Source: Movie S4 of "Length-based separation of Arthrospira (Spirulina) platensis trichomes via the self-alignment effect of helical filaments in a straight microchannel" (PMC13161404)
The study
The authors pump suspensions of Arthrospira (Spirulina) platensis strain NIES-39, a cyanobacterium that forms helical multicellular filaments (trichomes, about 10 µm in diameter and about 100 to 600 µm long), through PDMS-on-glass microchannels and record them with a high-speed camera on an inverted microscope.

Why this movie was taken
Channel width and flow rate were varied to compare how trichomes travel. The text cites this movie for the 150-µm-wide straight channel; the main device is 200 µm wide. Channels are 50 µm high. Single panel, greyscale, no fluorescent marker described: a straight channel on the left opens into an expanding channel on the right, and flow runs from straight to expanding. The small rectangles and "40" are not explained; they are probably distance marks in mm along the channel. Recording was at 2900 frames per s with 2 µs exposure; many movie frames are repeats. Flow rate, playback speed and scale bar are not given for this movie.

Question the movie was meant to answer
How do trichomes move, and what shape and orientation do they take, when carried through a channel of this width?

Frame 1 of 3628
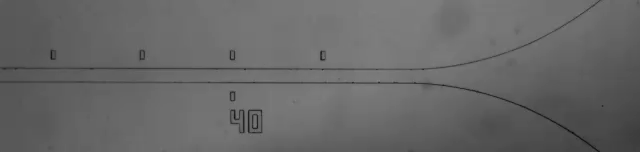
Arthrospira platensis NIES-39 grows as trichomes, chains of cells joined end to end and coiled into an open helix. The cells share a sheath and stiff peptidoglycan walls, so each filament behaves as an elastic spring: flow can bend or stretch it, and the walls tend to restore the coil. In culture, Arthrospira glides slowly by rotating against surfaces and floats with the help of gas vesicles; both are far too slow to matter in pumped flow, so here the trichomes should be passive bodies.

The experiment asks what the fluid does to them. In a straight channel, shear is steepest near the walls and lowest at the centreline, so a long filament may tumble, align or drift sideways. In the expansion, the fluid slows and spreads, which would compress a filament along the flow and could turn it crosswise. At 150 µm wide and 50 µm high, the channel is narrower than many trichomes are long, which probably limits tumbling.

At this moment no trichome can be recognised in the straight channel or the expansion, although a 10-µm filament would be only about a pixel thick at this magnification. The lone compact speck in the expansion lacks a filament's length and is probably debris or a short fragment. Flow cannot be judged from one frame.

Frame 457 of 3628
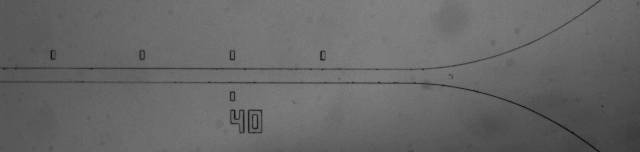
The flow carries in the first recognisable body, a short hook that is probably a trichome or a fragment of one, and delivers it to the mouth of the expansion. It runs the whole visible straight channel near the centreline at a steady pace and does not tumble: its shape stays the same, with ends about 50 µm apart and its rounded side facing mostly downstream. Its contour is under about 100 µm, much less than the channel width, so both walls leave it room, and the faster mid-channel fluid shears it only weakly.

The hook could be a single turn of the native helix, which is 20 to 60 µm wide in cultured A. platensis (PMC8229077). Alternatively, faster flow at the centreline may hold the filament bent. One view cannot separate these; a flow-held bend should relax downstream, whereas a native turn should persist. The compact speck farther downstream has not moved, so it is probably stuck debris rather than a suspended fragment.

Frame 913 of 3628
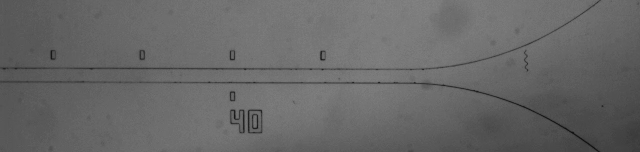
Diverging flow turns long trichomes crosswise and unbends them while their helix survives. The first long one is already folded in the straight channel, with the fold leading, and the fold is not fixed: its arms spread nearly to the walls, close into a narrow braid-like loop, and spread again before the mouth. It then opens through a bow with both ends trailing into a nearly straight coil about 370 µm long, roughly perpendicular to the flow, slowing as the channel widens. A second behaves differently. It slides along one wall of the straight channel for more than 4 mm as an unfolded, oblique coil, its trailing end at the wall, without turning. Only at the mouth does it swing crosswise, still about 240 µm end to end with some three turns.

The fold fits faster mid-channel fluid dragging the middle ahead; its opening and closing could be the hairpin rolling between floor and ceiling. Fluid that slows lengthwise while spreading sideways should pull filaments crosswise, probably with help from wall elasticity. Persistent turns suggest these forces bend the helix axis more easily than they uncoil it.

The hook opened a little at the mouth, its ends moving from about 50 to 75 µm apart, then kept the rest of its curvature. Part of the bend was therefore probably held by the flow, and the remainder may be a native turn.

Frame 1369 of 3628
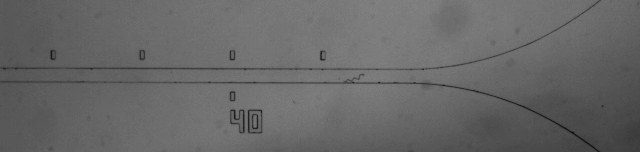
The trichome in the expansion keeps its helix but overshoots crosswise as the spreading flow carries it outward. Nearly perpendicular at first, it swings on until it leans about 15° the other way, its wall-side end ahead, then eases back almost to crosswise and leaves the view on its own side of the centreline. In so shallow an expansion, fluid beside the curved wall need not lag the centre, which could pull the wall-side end forward; that is a guess. The coil stays some 240 µm end to end with about three turns while its downstream steps shrink from roughly 700 to 400 µm. Its unchanged length suggests that the stretching here is too weak, or too brief, to pull a coil held by stiff cell walls any straighter.

After a gap without recognisable trichomes, another about 250 µm long rides the straight channel obliquely, its trailing end at the opposite wall and its leading end past the centreline. Longer than the channel is wide, it could not lie crosswise without bending. Over almost 4 mm it holds about 20° from the flow axis, coils visible, neither folding nor tumbling. Like the earlier oblique coil, it has settled into a stable attitude; the wall beside its trailing end and the slow change of flow speed near the centreline probably prevent it from turning over.

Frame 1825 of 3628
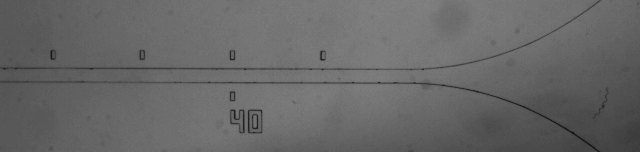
The spreading flow unfolds a long trichome into a nearly straight coil. In the straight channel this trichome rides as a looped tangle with its arms crossed, one end near a wall, and that shape hardly changes over more than 4 mm, so here the fold is locked rather than cycling. At the mouth the arms uncross, it passes through a hairpin with both arms trailing, and it opens through a bow until it lies about 25° off crosswise. Its ends move from roughly 140 to 360 µm apart, yet its length along the helix axis barely changes and its five or so turns persist. Unbending, not uncoiling, therefore accounts for most of the widening. Fluid slowing lengthwise and spreading sideways probably pulls the arms apart, with wall elasticity helping; the hairpin fits faster mid-channel fluid dragging its middle ahead.

The oblique 250-µm trichome held its angle all the way to the mouth, then turned crosswise at unchanged length. It swung about 12° past crosswise, again with its wall-side end ahead, before easing back and leaving while slowing. The expansion, not the straight channel, therefore set its final orientation. Longer trichomes may fold more readily in this channel, but two examples cannot establish that.

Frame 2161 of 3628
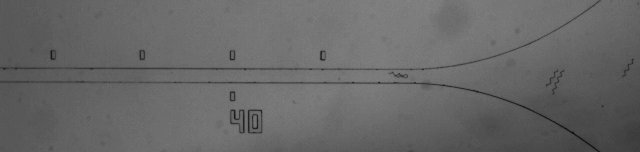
Two folded trichomes overtake each other without becoming entangled. They enter the straight channel separately, the shorter one ahead as an open chevron that keeps its shape, the longer one behind as a compact fold that narrows and spreads again. The longer one travels roughly a quarter faster. It catches up, the two overlap for about 2.5 mm, and it then draws clear in front before the mouth, with both filaments intact. In a 50-µm-deep channel the faster one probably rides nearer mid-height, so it can pass above or below its neighbour.

In the expansion, the leader lies obliquely and the follower opens from a bow. They now lie side by side, about 320 and 250 µm long, both tilted roughly 30° off crosswise with distinct turns. Their streamwise gap has shrunk from about 450 to 100 µm, as expected when the leader reaches slower fluid first.

A trichome ahead of them kept one curled shape along the straight channel, bowed across the mouth, then straightened into a coil about 250 µm long. Its tilt grew from about 28° to 40° off crosswise just after straightening, then eased to about 30° as it slowed, so turning is neither one-way nor complete. Its curled arrival also weakens my suggestion that only longer trichomes fold readily.

Another folded body, probably a single trichome, approaches the expansion, its arms spreading almost to the walls and then narrowing into a braid.

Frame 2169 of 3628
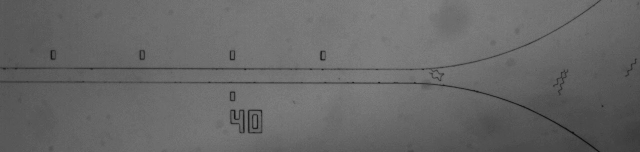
The folded body opens again as it reaches the expansion, confirming that it is a single trichome. Moments earlier its coiled arms overlapped like a loose braid behind a leading loop. Now one continuous wavy filament, probably 400 µm or more along its contour, forms an open hairpin: a blunt leading fold with both free ends trailing, one close to the wall. It has shortened along the flow from about 215 to 160 µm while widening from about 65 to 140 µm. Fluid that slows lengthwise and spreads sideways should do this, but the arms had already spread and closed once in the straight channel, where the fluid does not spread, so the mouth may be catching the fold in an opening phase. Such quick separation suggests the arms were overlapping or loosely wound rather than knotted. Its undulations persist, so the fold opens before the helix yields.

The hairpin moved roughly 400 µm while the pair downstream moved only about 70 µm, showing how sharply the flow slows. The pair's helices are now closer still, with little change in tilt.

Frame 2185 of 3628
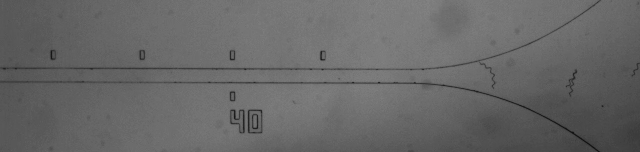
The diverging flow has opened the hairpin into a single bowed coil, again by unbending rather than uncoiling. Its ends move apart from roughly 45 to 225 to 335 µm and then hardly further, so widening nearly stops once little bend remains. About six turns stay distinct along the opened filament, showing that the corners of the hairpin were largely helical turns folded back on themselves. Sideways-spreading fluid, probably with help from wall elasticity, supplies the unfolding.

The opening is lopsided: one end lags beside the wall while the rest swings crosswise farther downstream. Slower near-wall fluid explains that drag; brief contact with the wall is possible but cannot be confirmed.

Downstream, the pair's helices close their gap and now largely overlap, nearer crosswise at about 15°, as the trailing one catches its slower leader. They could touch and interleave or lie at different heights; their still-separate tips show only incomplete overlap.

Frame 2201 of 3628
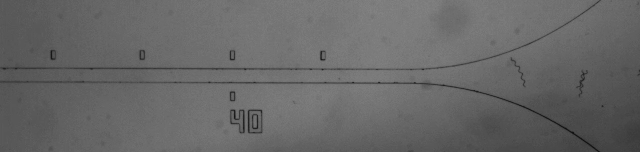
The lopsided unfolding is nearly finished: the former hairpin has lost most of its bow and is now a nearly straight helix, about 350 µm end to end, with its turns intact. That is hardly longer than before, so the remaining stretching flow still does not measurably uncoil it. The end that lagged beside the wall has come clear by roughly 80 µm, and both ends now advance about equally. Any wall contact was therefore brief, and the tilt, still some 25° off crosswise, was probably set during the uneven opening.

This trichome moves about 350 µm downstream while the pair ahead moves only about 100 µm, so slowing fluid packs them closer lengthwise.

In the pair, the tips away from the stray trailing tip, which had coincided, now fork apart. One filament has therefore shifted or turned relative to the other, so they are not locked together along their length. They may be crossing at different heights or sliding in contact; this view cannot tell which.

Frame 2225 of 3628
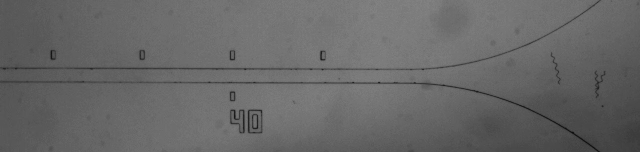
The expansion is still turning the former hairpin after its fold has gone. This trichome swings from about 25° to 15° off crosswise while keeping its length of about 350 µm and its distinct turns. It therefore rotates as an almost stiff coil, as expected where fluid slows lengthwise and spreads sideways. My earlier suggestion that uneven opening had set its tilt was too strong. It slows steadily yet still advances about 400 µm against the pair's 190 µm, so the spacing keeps shrinking.

In the pair, the fork widens from roughly 55 to 90 µm and runs deeper along the filaments, while the stray trailing tip is drawn into the overlap. The simplest reading is one trichome sweeping downstream across the other. Slowing alone would close a gap but not cause overtaking, so they probably travel at different heights, and hence speeds, although pivoting in contact remains possible. Neither coil visibly snags or deforms, arguing against entanglement.

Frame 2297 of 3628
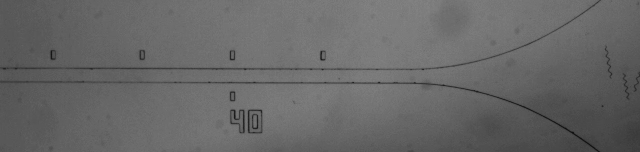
The pair separates into two independent trichomes, confirming that they were overlapping rather than knotted. The shorter one, overtaken in the straight channel, now leads: its hidden end slides clear of its longer neighbour, and both coils come away unbroken, with turns intact and lengths of about 230 and 300 µm holding steady. After parting, the leader keeps pulling ahead: the gap at their far tips grows from about 145 to 175 µm, although slowing fluid alone should shrink it. That supports different heights, and so different speeds, between floor and ceiling.

The trailing trichome swings from nearly crosswise to about 10° off, towards the side opposite its original lean, mostly while the overlap is clearing. Brief contact or the leader's flow disturbance may have nudged it, but solitary trichomes also swung past crosswise in this expansion, so the flow alone could explain it.

The former hairpin, with no such neighbour, continues towards crosswise, from about 15° to 10° off, at unchanged length. Its turning is slower than before, consistent with weakening flow gradients. It still advances about 620 µm against the trailing trichome's 340 µm, so trichomes keep bunching lengthwise.

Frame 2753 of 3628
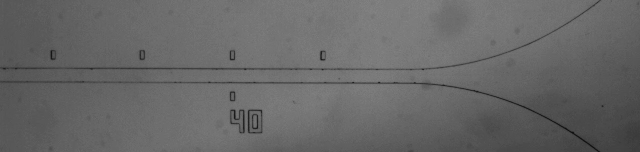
The expansion unfolds one more trichome, and its exit leaves the field empty. In the straight channel this filament is a compact folded body, about 145 µm along the flow, with what looks like a blunt fold leading and arms spread nearly from wall to wall. Past the mouth it is a lopsided bow about 240 µm end to end, one tip lagging. It then straightens into a helix of about 275 µm with roughly four turns, a length that holds afterwards. At this modest length it still arrived folded, further weakening any link between folding and unusual length.

Its turning is incomplete: tilt goes from about 32° to 27° off crosswise before it leaves. Since its step between those views is less than half the preceding one, it was already in slow, weakly diverging fluid. Its later orientation therefore probably depends on how unevenly it opened, reviving part of an idea I dropped for the former hairpin.

The absence of trichomes afterwards probably reflects sparse, uneven delivery.

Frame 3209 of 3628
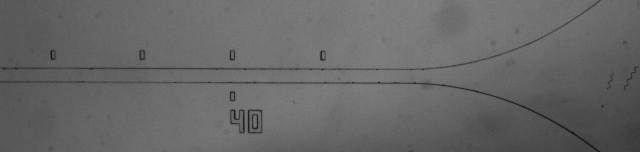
Delivery resumes with two trichomes, and the expansion again unbends both into coils. In the straight channel each keeps one folded shape nearly wall to wall over most of its run, with a blunt fold leading near the centreline and arms trailing towards the walls. That shape fits faster mid-channel fluid dragging the middle ahead. The follower opens to only about 190 µm with roughly three turns, so even a fairly short filament folds here.

The leader's orientation first moves away from crosswise. As its lopsided hairpin straightens, one arm longer and trailing, its tilt grows from about 32° to 52° off crosswise. Only then, as a straight coil of about 290 µm, does it turn back to roughly 30°, while its steps shrink from about 630 to 430 µm. Uneven unfolding therefore probably sets the starting tilt, and the spreading flow corrects it slowly. My view that turning simply fades downstream was too strong: spreading flow rotates oblique filaments faster than nearly crosswise ones. The follower, with more even arms, opens to about 20° off crosswise and barely turns further.

Their spacing falls from about 3 mm to 0.2 mm, showing how strongly slowing fluid bunches trichomes.

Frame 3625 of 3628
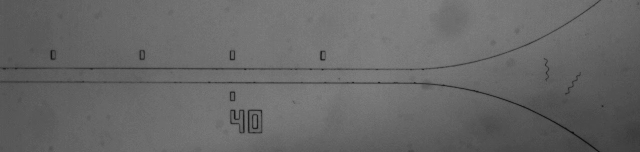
The straight channel delivers two new trichomes whose folds repeatedly close and reopen as they travel. Each spreads into a chevron reaching nearly wall to wall, draws in to a hairpin, closes into a narrow loop with its arms meeting or crossing, then springs out as a chevron again, always with the rounded fold leading. The follower repeats this after about 35 frames, or roughly 2 mm; the leader takes about 56 frames. Faster mid-channel fluid probably keeps dragging the fold ahead. The cycle could be the hairpin rolling over between floor and ceiling, where shear is steepest, or its arms being drawn in and released; one view cannot tell. Other folded trichomes held one shape, so height in the channel or length may decide which behaviour occurs.

The expansion then unbends both with turns intact. The follower opens to a four-turn coil about 245 µm end to end, within roughly 5° of crosswise. The leader, still bowed at about 15°, straightens to about 275 µm but swings away to roughly 35°, much as the previous leader did while straightening. It has drifted off-centre, where shear and slanting streamlines may rotate it, and uneven unbending may add to this.

Their spacing falls from about 1.9 to 0.3 mm, repeating the bunching.

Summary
Arthrospira trichomes behave here as passive, springy helices: the flow bends their axis far more readily than it uncoils them. With playback speed unknown, I give times as frames, and lengths assume a 150-µm channel, which agrees with marks 1 mm apart. The first probable trichome, a short hook, crosses the straight channel from about frame 400 to 457. Thirteen longer trichomes follow. Eleven travel folded with the fold leading; two (frames 771–862 and 1310–1380) ride obliquely beside a wall for several millimetres without turning. Some folds stay fixed, whereas others close into a narrow loop and spread again (frames 596–659, 2108–2171, 3431–3557). One folded trichome overtakes another in the straight channel (frames 2031–2080), and the overtaken one passes back in front in the expansion by frame 2297. There every fold opens, as at frames 2169–2225, where a hairpin becomes a nearly straight coil about 350 µm long with its turns intact. Faster mid-channel fluid probably drags each fold ahead of its arms; in the expansion, fluid that slows lengthwise and spreads sideways probably pulls the arms apart, helped by wall elasticity. The same slowing bunches successive trichomes.

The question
In the straight channel, most trichomes travel folded, with a rounded fold leading and coiled arms trailing. At least five of these folds close and reopen on the way, and the last two do so repeatedly, about every 35 to 56 frames. The two unfolded exceptions keep about 20° from the flow axis. After the expansion, long trichomes become nearly straight helices, roughly crosswise but usually not exactly: tilt can first grow to about 50° (frame 3067), oblique coils can swing 12–15° past crosswise, and several leave at 10–35°. The movie answers clearly for shape and partly for orientation and motion: trichomes are few, height is unseen, and flow rate is missing. It holds no other width. In the study's Movie S5, a channel about twice as wide, trichomes near mid-channel are bowed, oblique or open chevrons and none is closed into a loop, which suggests that narrowness tightens the fold; the two flow rates are unknown, so width alone is not proven.

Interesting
First, the helix turns survive while hairpins open (frames 2169–2201). In other work, coiling makes Arthrospira trichomes stiffer in bending than straight ones (PMC5945045), yet here flow folds them within 150 µm without removing the turns. I am confident of the shapes, less of the cause. Flow-rate series on helical and straight strains, with micromanipulated bending and stretching, would test it.

Second, some folds cycle while others are locked (frames 1569–1639 against 3473–3536). Cycling could be a hairpin rolling over in the steep floor-to-ceiling shear, with locked ones lying where that shear is balanced; this is a guess. Side-view imaging, or focusing at several heights, would decide. Repeated tight bending without visible breakage also raises hidden damage to septa or membranes, which membrane-dye uptake and regrowth after passage would show.

Third, a pair overlaps twice, once in each direction of overtaking, and slides apart without snagging (frames 2031–2080 and 2164–2297). The sheaths may adhere weakly over such brief contact, or the filaments may never have touched, travelling at different heights; their different speeds in the same channel make me lean towards the latter. Side imaging, and varying contact time and sheath polysaccharide, would separate these.

